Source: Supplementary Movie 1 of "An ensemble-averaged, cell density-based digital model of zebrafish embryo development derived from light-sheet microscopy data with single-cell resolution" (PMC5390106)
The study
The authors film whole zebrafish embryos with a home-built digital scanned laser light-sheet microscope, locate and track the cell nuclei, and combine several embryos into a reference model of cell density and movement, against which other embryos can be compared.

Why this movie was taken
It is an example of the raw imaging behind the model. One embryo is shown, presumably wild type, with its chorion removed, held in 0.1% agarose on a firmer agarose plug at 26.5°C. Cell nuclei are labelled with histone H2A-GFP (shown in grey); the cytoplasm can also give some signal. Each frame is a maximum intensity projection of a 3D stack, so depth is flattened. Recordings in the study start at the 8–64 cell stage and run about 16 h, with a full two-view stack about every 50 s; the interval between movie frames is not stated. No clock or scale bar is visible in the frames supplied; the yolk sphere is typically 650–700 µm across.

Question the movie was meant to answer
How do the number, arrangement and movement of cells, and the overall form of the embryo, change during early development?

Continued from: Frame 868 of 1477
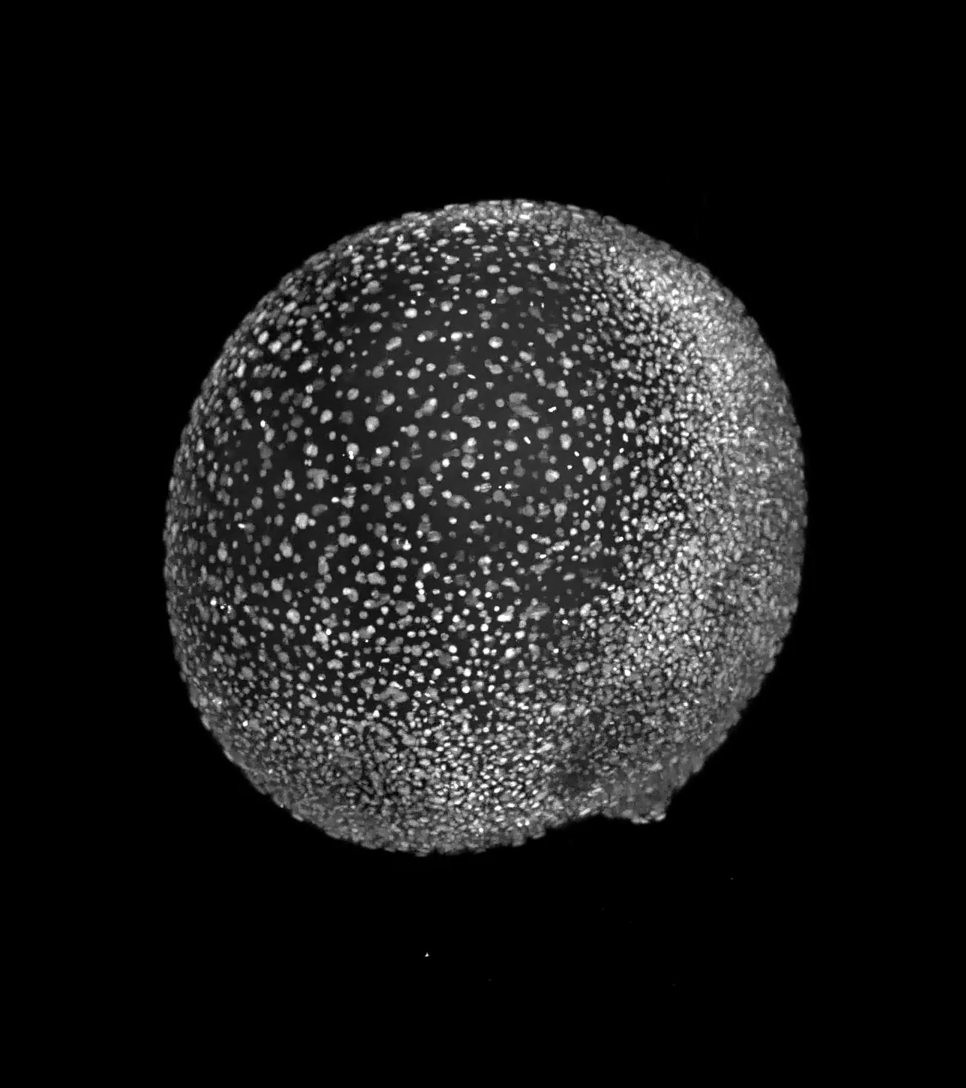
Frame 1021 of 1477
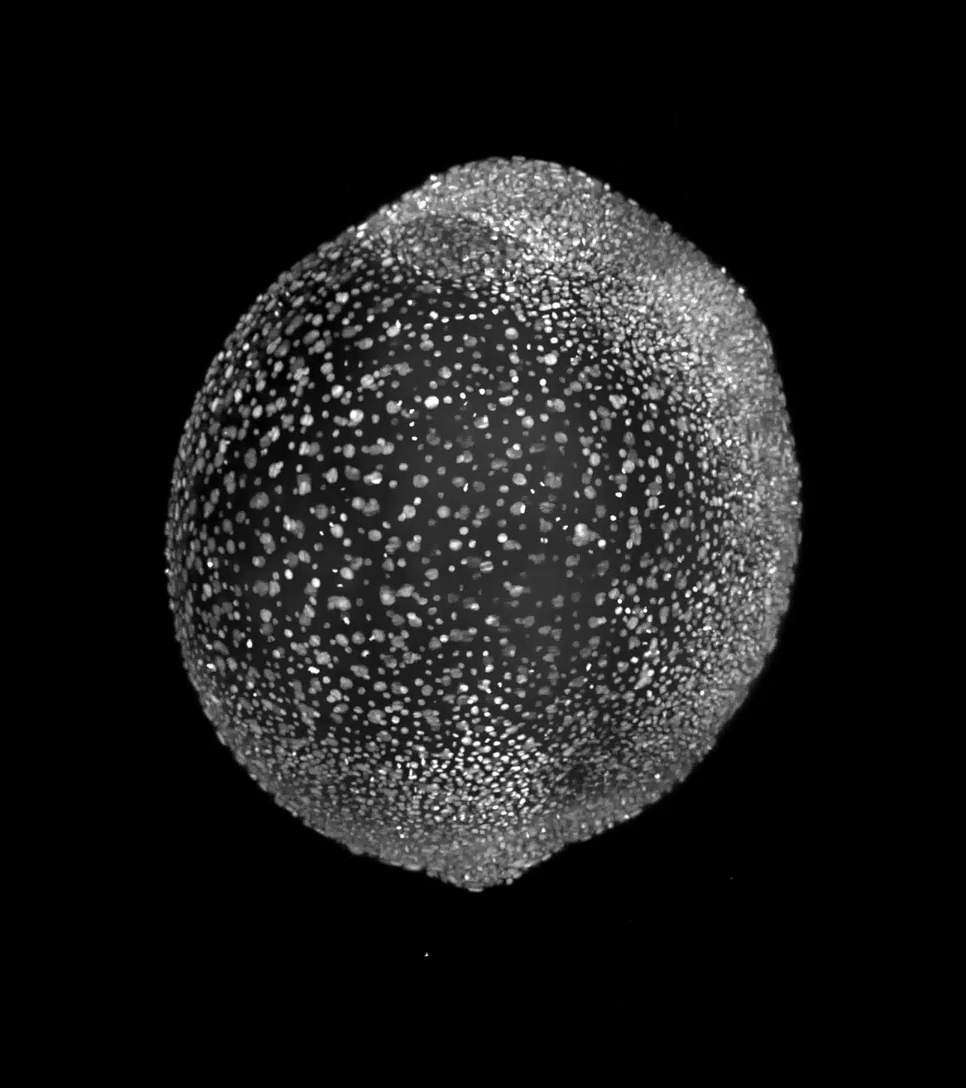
The embryo is extending its converged cells into a head-to-tail axis, probably passing from late gastrulation to the bud or earliest somite stage. Along the trunk, the dense band has narrowed toward the dorsal edge and left the lateral face sparser, as mediolateral intercalation would do. Early on, lateral nuclei streamed toward the band while its anterior part flowed animalward, the paired movement expected of convergence and extension. At the animal pole, cells first crowded, then heaped into a raised head rudiment. Late in the interval a dim oval with a denser rim appeared on its side, probably an optic primordium forming from the anterior neural plate, though the polster is an alternative.

Later, nuclei all over the open face swept vegetally and toward the dorsal side, large and small ones alike. Most of that sweep could be a turn of the whole embryo by about 10 degrees, so head position alone is a poor measure of extension. The vegetal bump moved the opposite way, away from the dorsal flank, and merged into a broader, blunt cone. A turn cannot explain that, which favours a dorsal blastopore lip becoming the tailbud over simple yolk extrusion. With mass added at both ends, the embryo is lengthening from a sphere into an oval. No somite boundaries can be made out yet.

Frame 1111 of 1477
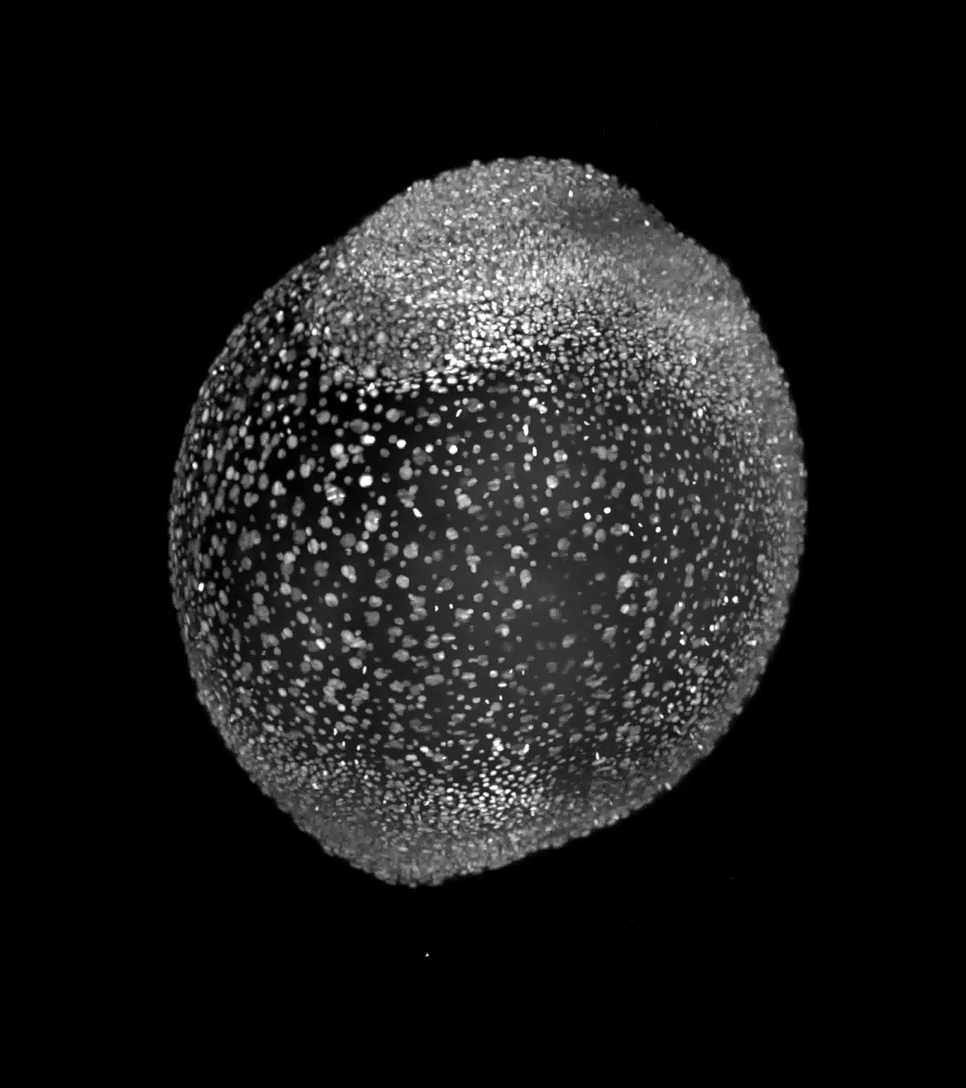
The embryo is advancing its head rudiment over the yolk while the tailbud consolidates at the opposite end, probably around bud to early somite stage. At the animal side, crowded nuclei have spread ventrally over the open face, and the dim oval moved and enlarged with that front throughout. Its steady place at the leading edge now favours the polster, the anterior prechordal mesendoderm, over the earlier optic-primordium reading, although no midline is visible to decide it. Nuclei bordering the head have become flattened along the edge, perhaps because tissue bunches or stretches there.

The large and small nuclei of the open face moved vegetally along with the head, as one sheet. Either the embryo is still turning, by roughly 13 degrees, or the surface layers are being carried together. The head moved ventrally about twice as fast as such a turn predicts, and the upper trunk moved toward the head, so axis extension accounts for the remainder.

A dimmer saddle has opened between head and trunk, possibly neural tissue folding inward, though thick tissue blocking light could also darken it. The vegetal cone kept moving away from the dorsal flank, against the face's movement, and lost its point, becoming a broad dome, as expected if incoming cells fill out a tailbud. No somite boundaries are visible.

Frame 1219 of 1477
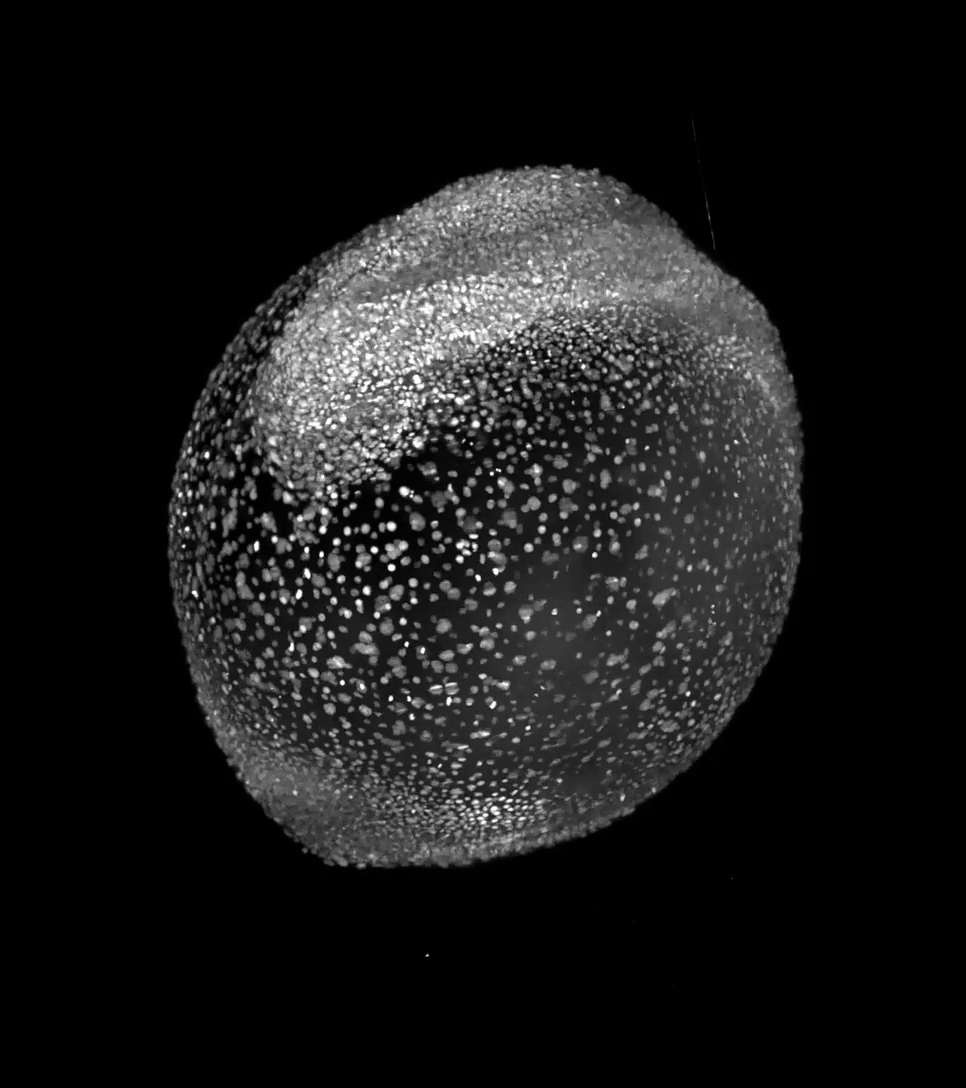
The embryo is still lengthening and narrowing its axis, probably in early somite stages, and the head now looks like a folding neural rudiment. Head tissue has advanced steadily over the yolk, while behind it the lateral border of crowded nuclei retreated dorsally, tilting a roughly level edge into an oblique one. The open face still drifts with the head, consistent with a further turn of about 10 degrees, but the head outran it and the tail end moved the other way. Such differences fit convergence and extension on top of a turn, rather than sliding or turning alone.

The dim saddle lengthened into a furrow running along the head between two crowded ridges. Its shape supports neural tissue sinking toward a keel over simple shading, though the turn may have helped expose it. If the furrow is the midline, the former dim oval lay to one side, which weakens my polster reading and reopens optic or lateral head tissue. The oval has since filled with bright nuclei, and its front has loosened, with scattered nuclei just ahead.

The tailbud has broadened further and shifted ventrally beneath the yolk. Somite boundaries remain unseen.

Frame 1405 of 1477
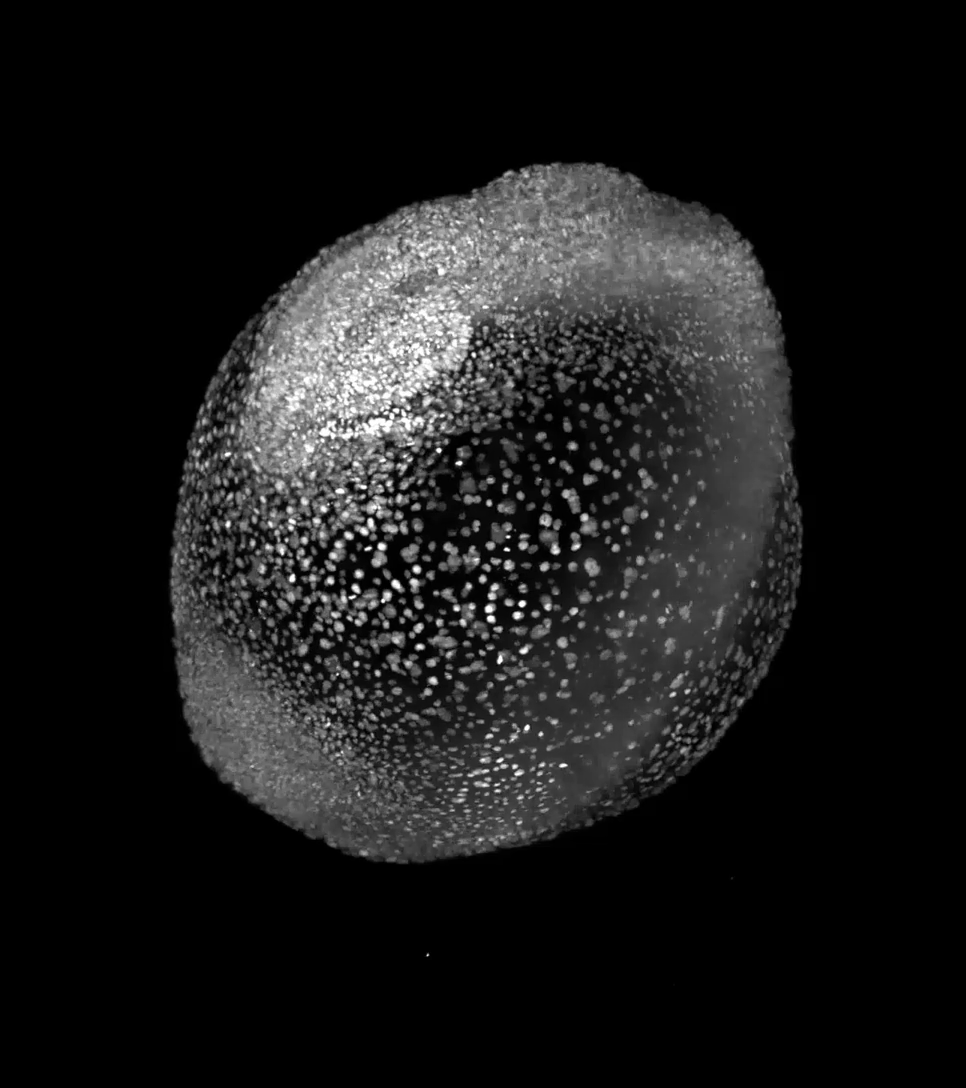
The embryo is separating a compact paired-organ rudiment from its neural axis, probably an optic vesicle bulging sideways from the forebrain. Its trunkward end first became distinct from the adjoining sparse tissue, then rounded up and gained a sharp border. That shape fits evagination, in which eye-field cells polarise into an epithelium and bulge laterally instead of compacting into a keel like more caudal neural tissue (PMC3898423), though the projection cannot show the lumen or its attachment. It strengthens the optic reading over the polster. The furrow faded early as tissue filled the head.

Below this rudiment, nuclei loosened and spread over the yolk, while a crowded row formed late along its ventral edge. These cells could be hatching-gland precursors, head mesenchyme or surface ectoderm; the label cannot separate them.

The tailbud has moved ventrally and toward the head, shortening the yolk gap between the axis ends. The open-face nuclei have now almost stopped moving, so the continuing travel of head and tail is tissue movement and not a turn of the embryo. A nucleated strip also emerged beyond the trunk. With the surface so still, narrowing of the trunk, which would uncover the far side, explains it better than roll. Somite boundaries remain unresolved.

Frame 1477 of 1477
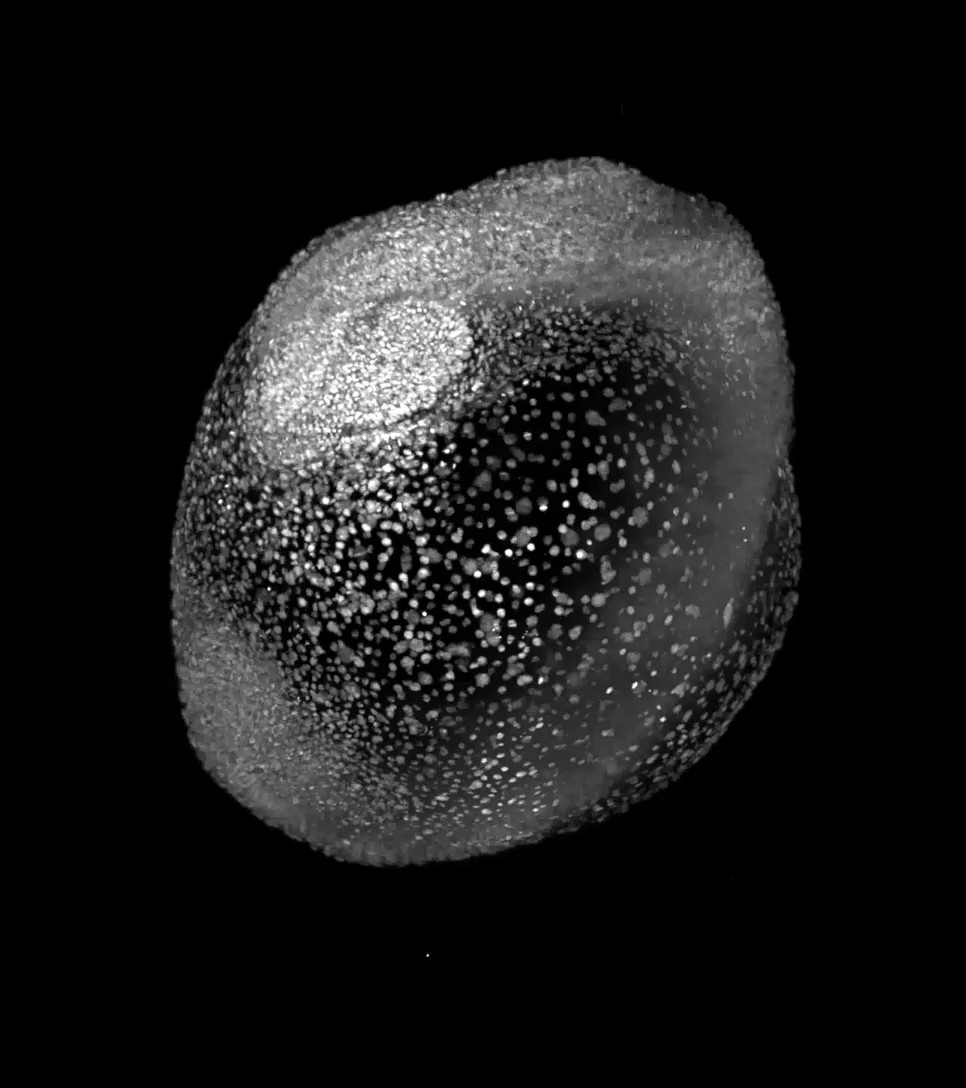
The embryo is giving its optic vesicle a clearer shape as the eye rudiment separates from the brain. The rudiment already had a sharp trunkward end. It has now gained a curved dorsal border against the brain and, mostly late in the interval, a narrow dark groove along its ventral edge. Its anterior end still merges with the head. In other work, zebrafish optic vesicles separate from the brain posteriorly while staying attached anteriorly, so this pattern strengthens the optic reading, although the stalk and lumen are hidden.

Outside the vesicle, nuclei behind and beneath it are increasingly elongated parallel to its rim, probably because mesenchyme or surface ectoderm is fitting around a firmer epithelium. Compact bright bars and pairs among nuclei over the yolk suggest scattered mitoses.

The tailbud and overall outline barely changed, and the strip beyond the trunk did not widen, so roll adds little here. The embryo ends probably in early-to-mid somitogenesis, though somite boundaries remain unresolved.

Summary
A zebrafish embryo first multiplies its cells from maternal supplies, then spreads and rearranges them over one yolk cell to build a body axis. No clock is visible, so times are frame numbers.

At frame 1 the embryo is a cap of a few large blastomeres, with histone largely cytoplasmic. By frames 136–181 it had cleaved into hundreds of smaller cells, histone had moved into nuclei and a mitotic wave had crossed the blastoderm. By frame 367 divisions were scattered among roughly 1,000 visible nuclei, and yolk syncytial nuclei below the margin had divided together three times, consistent with passage through the mid-blastula transition.

Epiboly was clear by frame 553, when the visible margin was already past the equator; the flank that became dense had lagged and briefly halted. Cells gathered toward that flank, probably dorsal, by frames 745–868, while the facing yolk became sparsely covered. From frames 1021 to 1219 a head rudiment and tailbud formed as the axis lengthened. By frames 1405–1477 a probable optic vesicle had separated at its trunkward end. Internalisation, blastopore closure and somites were not resolved.

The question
The movie answers this partly. Cell number rises clearly from a few cells (frame 1) to about 200, 400 and 1,000 visible nuclei (frames 136, 181, 367), but overlap prevents true counts, especially later. Arrangement changes clearly, from a dense, fairly even cap (frame 367) to a crowded flank beside a sparse face (frame 745), then an axis with distinct head and tail ends (frames 1111, 1477). Form passes from lobed cap to dome, near-sphere and oval. Movement is shown mainly at tissue scale: epiboly between frames 367 and 868, then convergence and extension. Between about frames 940 and 1220 the open face also swept as one sheet, much like a turn of the whole embryo by some 30 degrees, so part of the head's advance then may be turning. The tail moved against that sweep, and both axis ends kept moving after it stopped (frames 1219–1405), so the extension itself is secure. Flattened depth hides inward movement and individual paths, and one embryo shows no variation.

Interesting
Yolk syncytial nuclei divided together three times (about frames 184–196, 226–241 and 295–321), first ahead of the neighbouring marginal cells and last as a wave from one side. They then stopped dividing visibly, led the margin and elongated along it (frames 367–745). This suggests cycle exit followed by mechanical coupling to epiboly. I am confident of the sequence, less of the cause. Laser-cutting the syncytial actomyosin ring, or depolymerising microtubules, while tracking these nuclei would test it.

Cells near the animal pole entered mitosis before marginal cells (frames 136–181). The delay could reflect a local gradient in cell size or nuclear-to-cytoplasmic ratio, or a spreading cell-cycle signal. I am confident of the wave, unsure of its origin. Measuring cell volumes with a membrane marker and a Cdk1 sensor, with Chk1 inhibited, could separate these.

The future dense flank's margin stood still around frames 523–571 while the opposite flank kept advancing. This may be a dorsal pause as cells internalise, or uneven pulling by the yolk. The halt is clear, its cause is not. A goosecoid reporter with tracking of cells in depth at the margin would test it.

Nuclei over the open yolk face vary greatly in size (frames 745–1477). They may mix enveloping-layer and syncytial nuclei, some perhaps polyploid. The size range is clear, their identity only probable. A krt4 reporter, syncytium-injected histone-RFP and DNA-content measurements would test it.

